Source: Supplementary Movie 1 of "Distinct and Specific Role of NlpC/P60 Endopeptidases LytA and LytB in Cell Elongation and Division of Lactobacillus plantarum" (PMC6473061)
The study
The authors work on the rod-shaped, non-sporulating Gram-positive bacterium Lactobacillus plantarum. They inactivate or deplete, singly and in pairs, four predicted enzymes that cut peptidoglycan, the mesh of the cell wall (LytA, LytB, LytC, LytD), and examine growth, cell shape and the cell cycle.

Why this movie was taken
It is the wild-type reference (strain NZ7100, no lyt gene altered) against which time-lapse movies of mutant strains are compared. Live bacteria grow on a 1% agarose pad containing MRS medium at 30°C, imaged on an inverted microscope with a 100x oil objective. It is a single greyscale panel that looks like phase contrast (cells dark, halo bright), with no fluorescent marker and black borders at the sides. The frame interval and total duration are not stated, and the first and last frames show no clock or scale bar. The file has 120 frames, about 21 of them distinct.

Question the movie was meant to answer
How do the size, shape, number and arrangement of wild-type cells change over time on the pad?

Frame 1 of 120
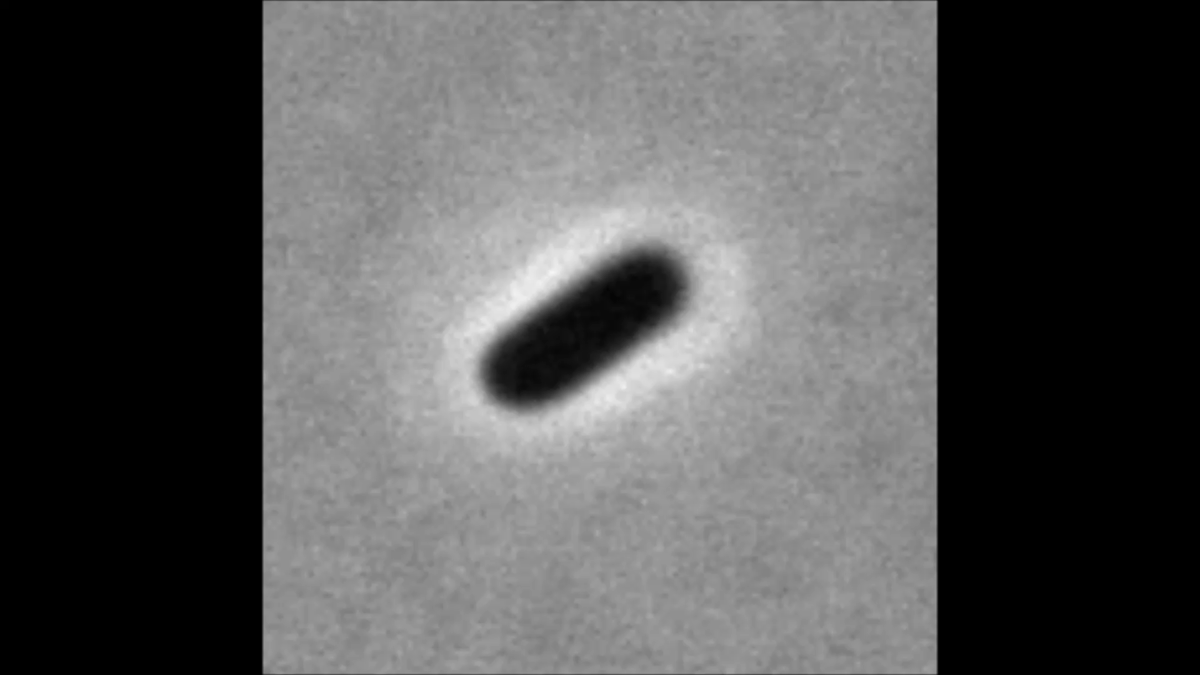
A single wild-type *Lactobacillus plantarum* cell, with all four lyt genes intact, is the founder of whatever colony forms on this nutrient pad. Its shape is held by a thick peptidoglycan wall that resists turgor. To lengthen, a rod like this must insert new strands into the side wall while hydrolases cut old bonds so the mesh can stretch; to divide, it builds a septum at midcell, which hydrolases then split so that the daughters come apart. In other Gram-positive rods, losing such enzymes can slow elongation, distort the shape or leave daughters joined in chains. This movie shows how growth and separation run when LytA to LytD are all available, the baseline for the mutants.

At present the cell is a straight, smooth rod, roughly two and a half to three times as long as wide, with even width and two rounded poles, so its wall is bearing turgor uniformly. It is uniformly phase-dark, meaning the cytoplasm is dense and the cell has not lysed. No constriction shows at midcell, so it is probably between divisions, although phase contrast would not reveal a thin, incomplete septum. It has no attached sister. One frame cannot tell whether it is already growing or still adapting to the pad.

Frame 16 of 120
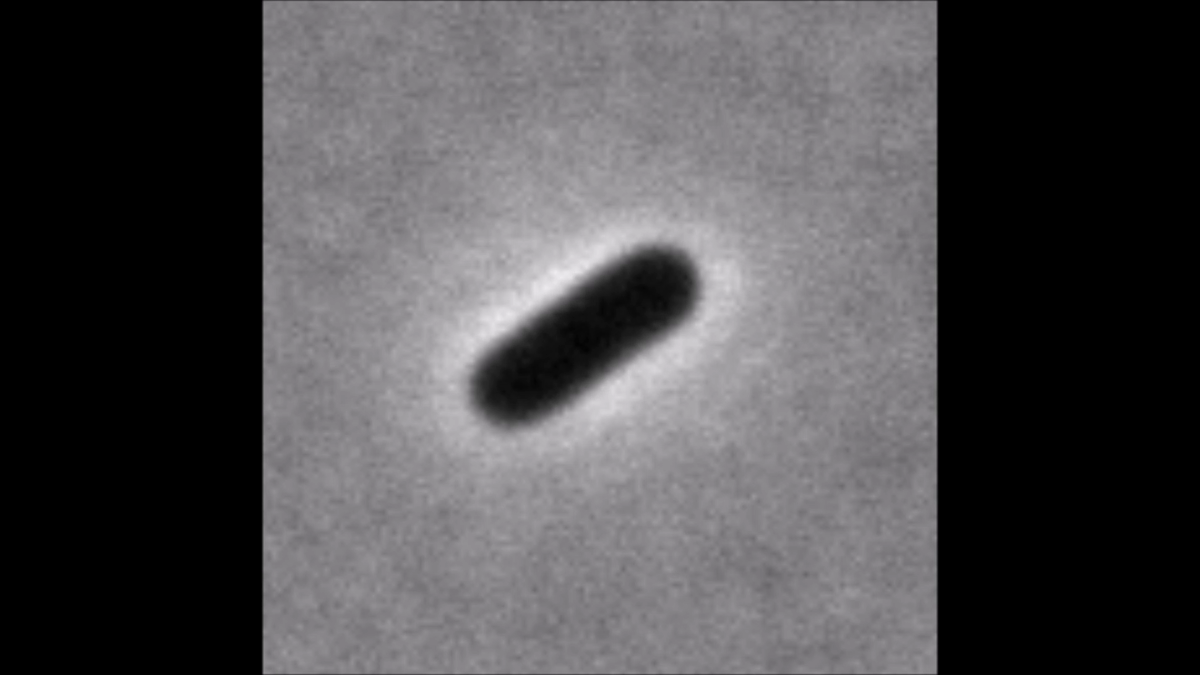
The cell is already growing, which settles the question left open at the start. It has lengthened by roughly a tenth or slightly more, with no clear change in width, and the gain builds over successive images. The rod is therefore adding volume almost entirely along its axis. In rod-shaped bacteria generally, this comes from inserting new peptidoglycan into the side wall while hydrolases cut older bonds, so that turgor can stretch the mesh lengthwise without swelling it sideways. That is probably happening here, but an unlabelled outline shows neither where new wall goes in nor which Lyt enzyme, if any, does the cutting.

The smooth sides and rounded poles suggest that synthesis and cutting are balanced. The cytoplasm stays uniformly phase-dark, so biomass is probably keeping pace with volume. No midcell constriction is visible, so the cell is elongating without visible division, although an early septum could be hidden.

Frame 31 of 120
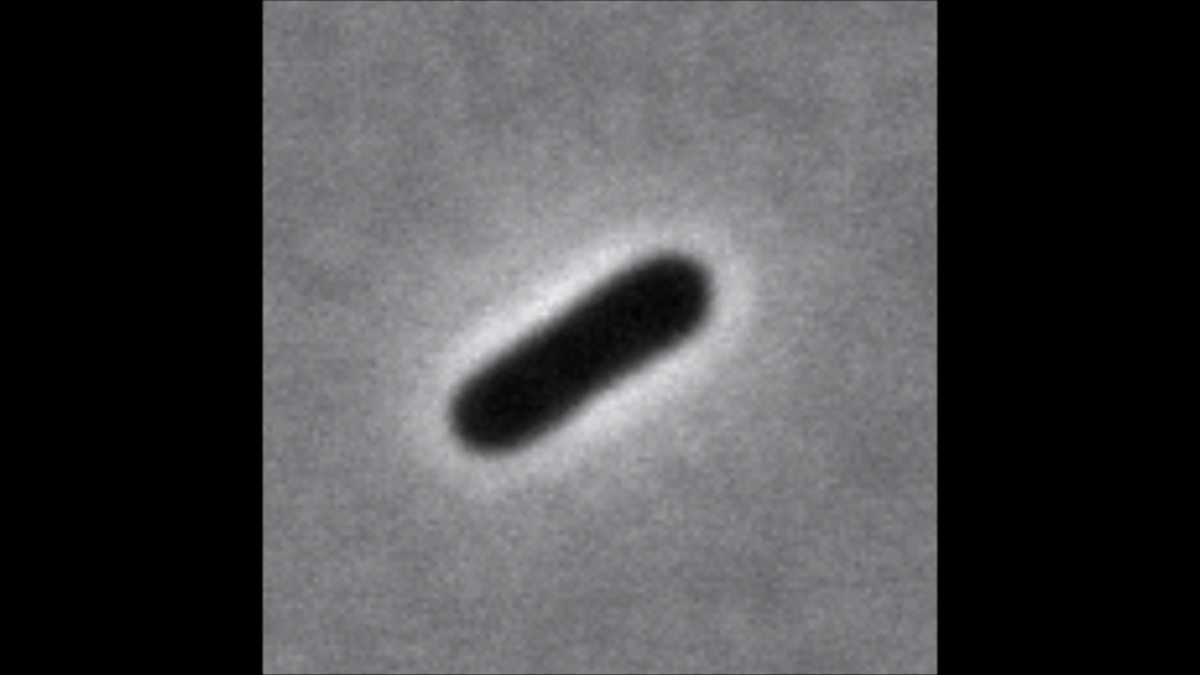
The founder cell keeps elongating and may now be starting to divide. It has gained roughly another sixth of its length while the width of its two halves has barely changed, so growth is still directed along the axis.

What is new is a very shallow waist near midcell, clearest as a slight inward dip on one flank and absent earlier in this interval. A waist there fits the onset of septation. In other Gram-positive rods, FtsZ recruits the wall-synthesis machinery to midcell and new peptidoglycan grows inward as a cross-wall, while hydrolases begin opening its outer edge so that turgor can round the new poles. The same is probably beginning here, but no septum or enzyme is visible, and a slight bend could also indent one side. Deepening on both flanks would confirm division. The cell remains one continuous phase-dark body, so nothing shows that the daughters' cytoplasms have separated.

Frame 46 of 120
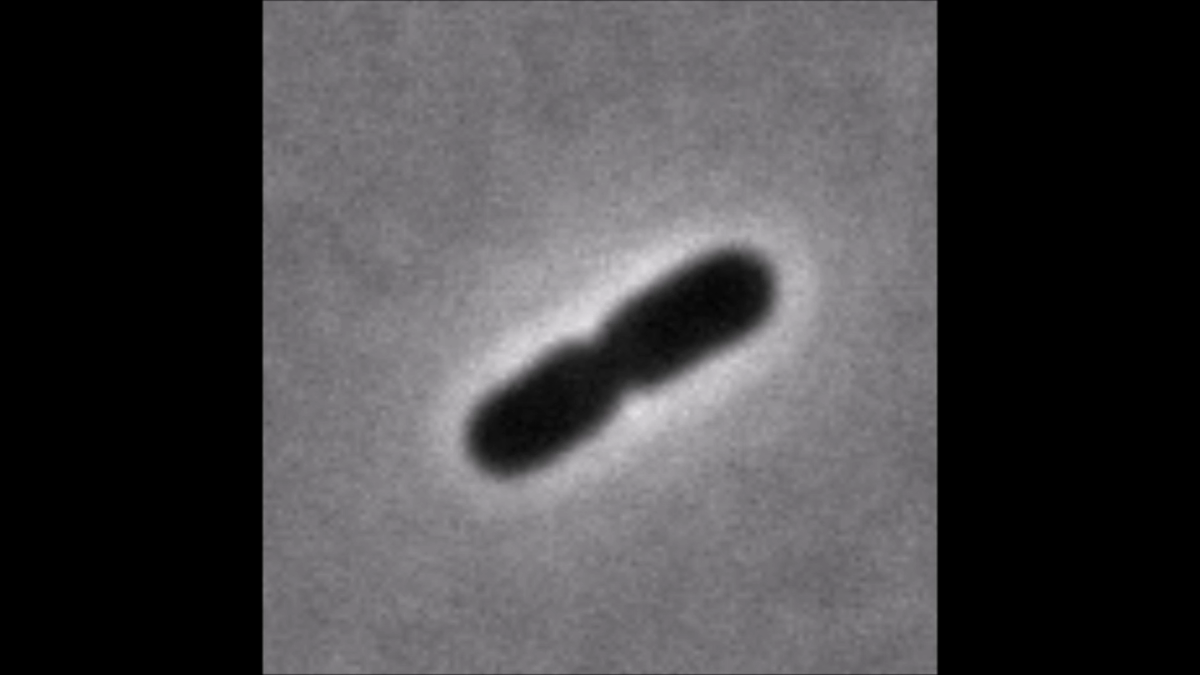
The founder cell is dividing. The shallow waist has become a notch on both flanks, already two-sided in the middle of this interval, and has deepened to about two thirds of the rod's width, which rules out a simple bend. It lies slightly off midcell, so one daughter-to-be is already about a sixth longer than the other.

The cell also gained nearly a fifth in length while the halves kept their width. Elongation therefore runs on at an undiminished pace during constriction. That is unexpected, because an earlier time-lapse of this same wild type reported that elongation stops while the septum forms (PMC3482227). The rounding shoulders beside the notch can account for only part of the gain.

In other Gram-positive rods, such rounding happens as hydrolases split the outer edge of the septum and turgor bulges the exposed wall outward. The same is probably happening here, with cutting following septum synthesis closely. The cutter need not be a Lyt enzyme: in L. plantarum the glucosaminidase Acm2 is the one known to be required for final daughter separation (PMC3533731).

The waist is still phase-dark, only slightly paler than the halves. The daughters remain attached, and whether a complete septum already separates their cytoplasms cannot be seen.

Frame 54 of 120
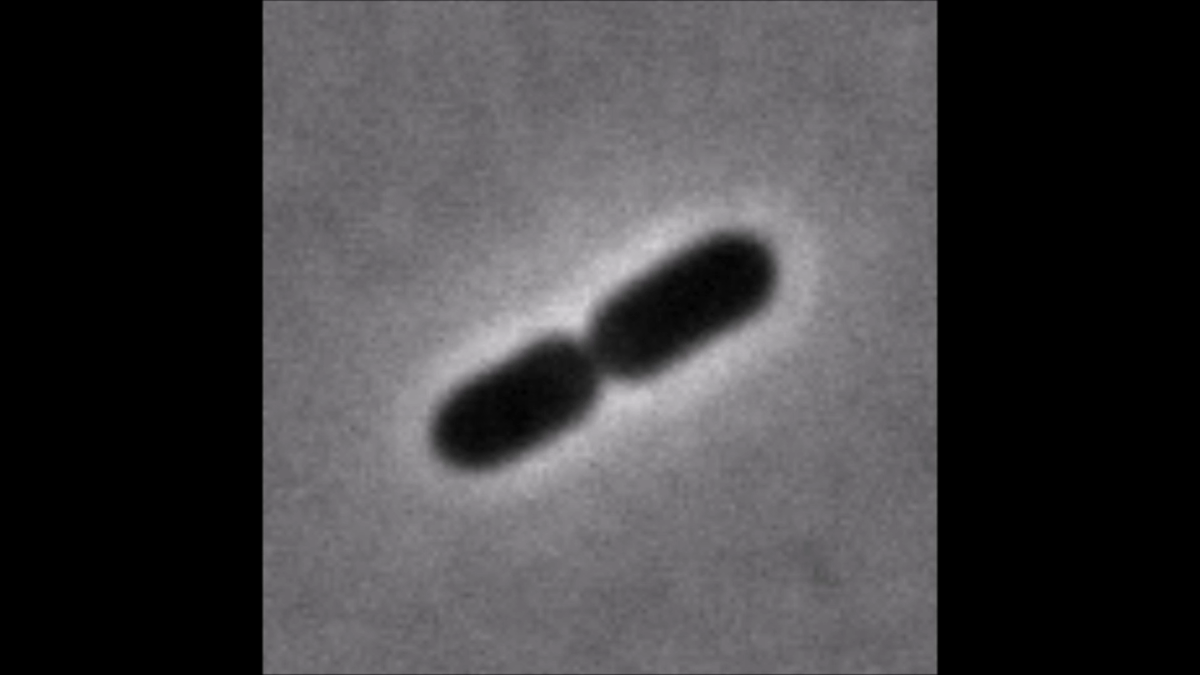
The two daughters are separating, and the septum between them is probably complete. The notch, which had been deepening step by step, now closes in faster from both flanks, from about two thirds to a little over a third of the rod's width in one imaging step. It leaves a narrow, paler junction, and both facing ends round into poles. The halves stay in line rather than snapping into a V, so the septum is probably being opened gradually all round its rim while turgor bulges each exposed half outward. In the related Lactococcus lactis and Streptococcus mutans, septa also resolve gradually rather than by sudden rupture (PMC4999543). The daughters still touch, and phase contrast cannot tell a last peptidoglycan link from simple contact, nor whether a Lyt enzyme or Acm2 does the cutting.

The pair is about a ninth longer with little change in width. Some of that gain may come from the flat septal wall doming into two poles, and the rest from continued side-wall elongation. The daughters are unequal, one about an eighth longer, so division was only roughly medial. Both stay straight and evenly phase-dark, so the wall was opened without visible lysis.

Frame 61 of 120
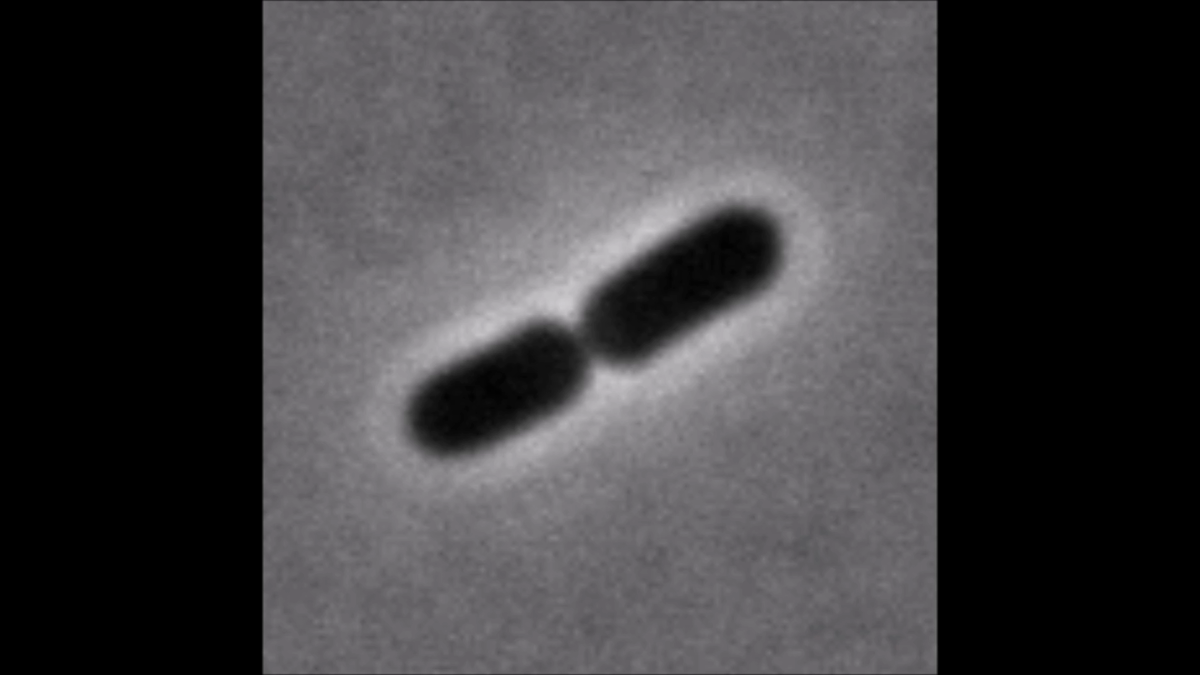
Both daughters have gone straight on into elongation, with no visible pause after division, while the junction between them is still being opened. Each dark body is roughly 5 to 7% longer at constant width, so the length difference between the sisters persists, now about 15%. The pair as a whole is about 8% longer. Part of that comes from the junction, which has narrowed further and become clearly paler as the facing poles finish rounding. The rest is probably side-wall growth, with peptidoglycan insertion and bond cutting still balanced in both cells.

The visible splitting has therefore been spread over several imaging steps, from the first notch to this thin neck, and was not completed in a single step. The daughters remain end to end, joined or touching. A last strand of uncut wall could hold them, but so could surface adhesion or confinement under the agarose, which would leave freed sisters pressed together as they lengthen. Neither daughter shows a new midcell waist, so both are elongating without visible constriction, although early septa could be hidden.

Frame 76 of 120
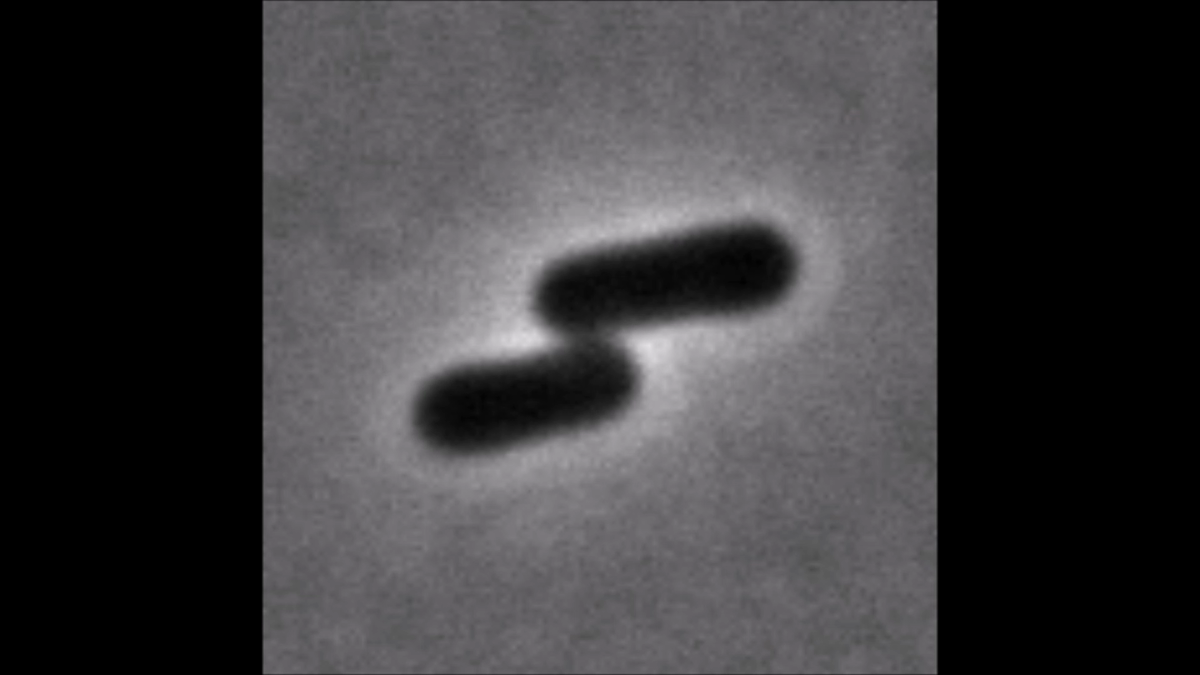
The sisters have very probably come fully apart, because they now slide past each other while they grow. Their facing poles first shift sideways, then slip into a short overlap, leaving the two rods almost parallel and touching near their shoulders, with both new pole tips clear of the contact. A wall link at the middle of the old septum should have kept those tips together, and a link at one edge should have folded the pair into a V. Hydrolases have probably therefore cut the last peptidoglycan, although a thin thread of wall would not be visible.

Growth probably drives the slip. Sliding into a side-by-side pair is also the usual outcome for Escherichia coli sisters on agar, where it depends on how the cells interact with the gel (PMC2818839). Here the longer daughter gained roughly a seventh to a sixth in length and the shorter about an eighth, so their inequality has increased slightly, to nearly a fifth. Neither has widened. The halves carrying the new poles now look slightly slimmer than the old-pole halves, which could be real or an effect of the neighbour's halo. Neither shows a convincing midcell notch yet.

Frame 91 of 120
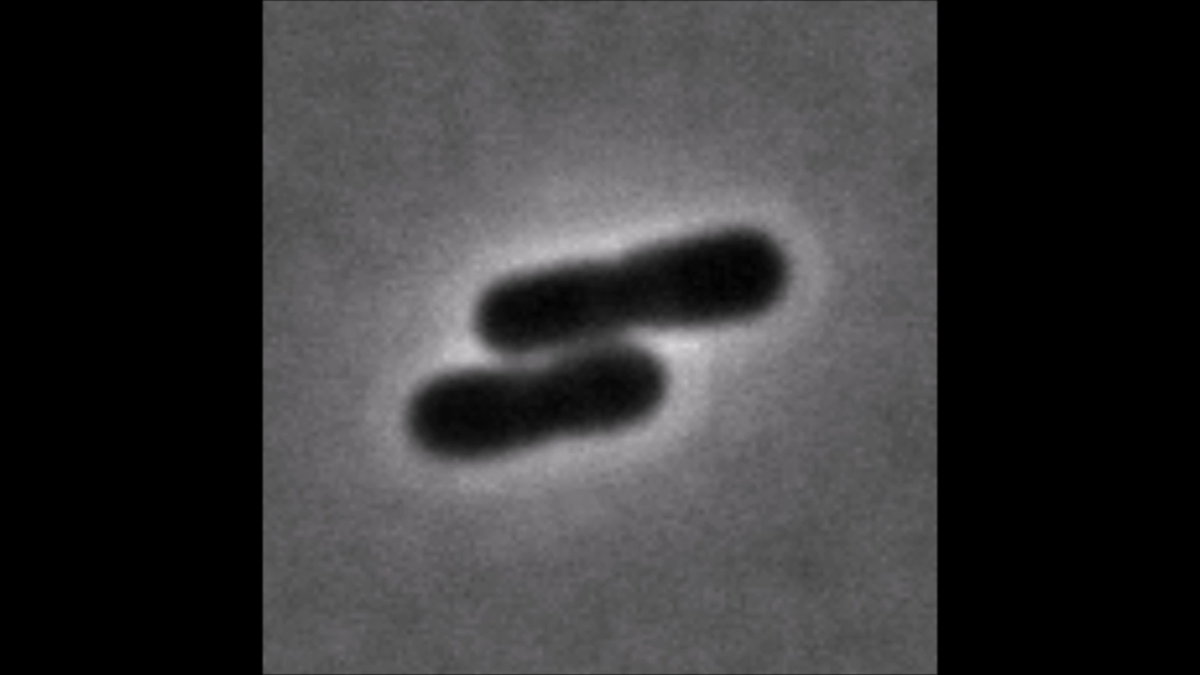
Both daughters have begun to divide, opening the second round of the cell cycle. Each now has a waist near midcell, indented on both flanks, so simple bending is unlikely. The dips are faint at first and become clear in the latest step. The near-synchrony suggests that the sisters, despite their unequal lengths, inherited similar cycle timing. As in the founder, each waist probably marks septal wall growing inward while hydrolases begin opening its outer edge. Neither cell has split, and septum completion remains hidden.

Elongation continues: the longer daughter gains nearly a fifth and the shorter about a seventh. Their old poles stay almost in place, so nearly all the added length goes into a deeper side-by-side overlap. The new poles sliding this far apart strengthens the case that the last wall link is gone. Growth supplies the sliding, but adhesion or agarose confinement probably helps keep the flanks together and the pair compact rather than chained.

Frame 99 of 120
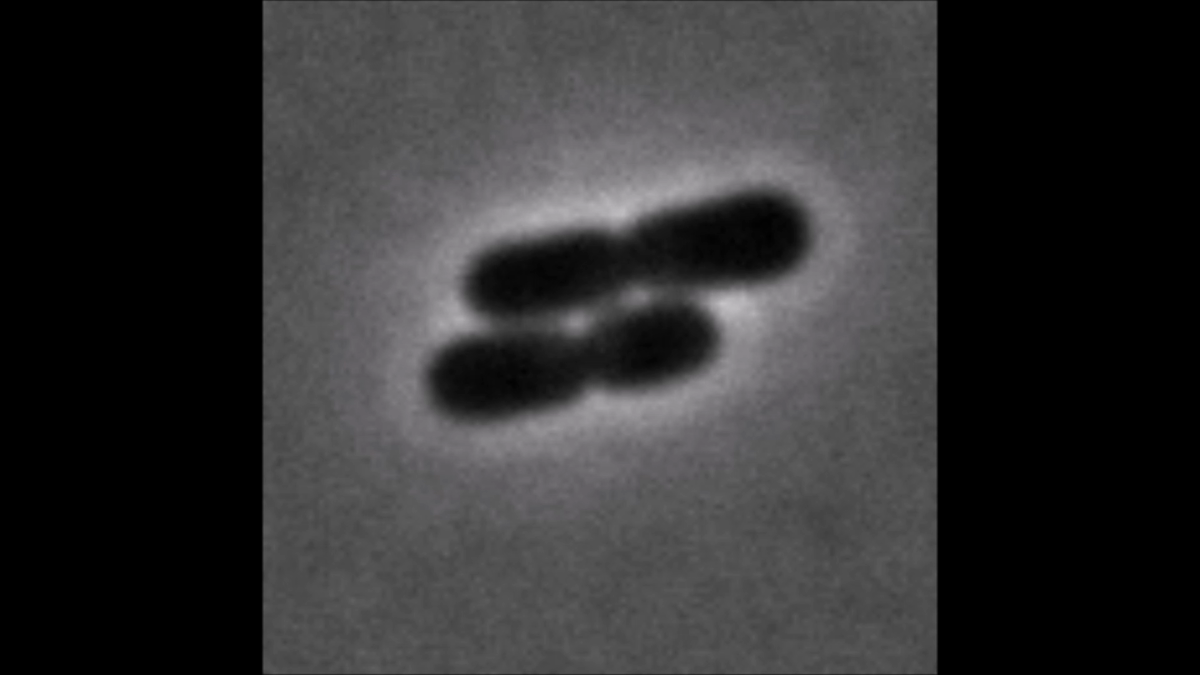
Both daughters are now well into cell division. The faint waists have become sharp notches on both flanks of each rod, cut to about half the rod's width, and the shoulders beside them are rounding into poles. This repeats the founder's sequence, with hydrolases probably opening each septum from its rim while turgor bulges the exposed wall. Even the flanks facing the sister cell are notched, so close contact does not block cleavage. The bridges remain phase-dark and only slightly paler, so neither cell has split, and septum completion is still hidden.

The two cells remain close in division stage, as their near-synchronous start suggested. In each, the half carrying the old pole is longer, by about a tenth in the longer cell and about a fifth to a quarter in the shorter. This could reflect an off-centre septum or unequal growth of the halves, and two cells cannot establish a rule.

Elongation continues during constriction, by about an eighth, as it did in the founder. The pair's total span hardly changes because the added length again goes into side-by-side overlap.

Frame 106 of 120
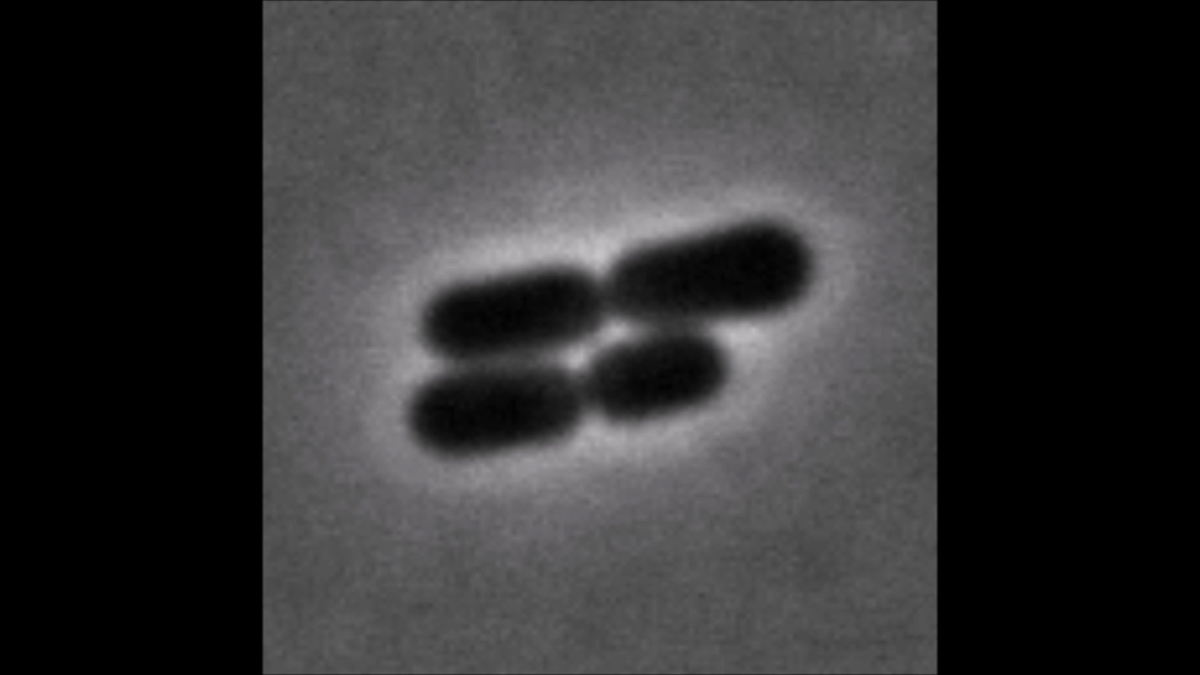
Both daughters have now split, and nearly at once, giving four cells after two rounds of division. In a single imaging step each phase-dark bridge shrank from about half the rod's width to a thin, paler junction flanked by rounded new poles, a larger advance per step than the founder made. Both septa are therefore probably complete, with hydrolases opening them while turgor domes the exposed wall. The sisters still touch end to end, so final detachment is unproven. The enzyme responsible cannot be identified and need not be a Lyt enzyme, since Acm2 is the known separator of daughters in this species (PMC3533731).

The two splits came within one step of each other despite the daughters' unequal lengths, so their cycles stayed closely matched from first waist to cleavage. The new junctions are already as thin and pale as the founder's was one step after its split. One full cycle therefore took six to seven imaging steps, or about 45 to 52 movie frames, though not a known time in minutes.

The longer pair gained about an eighth end to end and the shorter about a tenth, partly from pole doming. The old-pole cell remains longer in each pair, so the products differ in size. The four cells form a compact, two-row cluster.

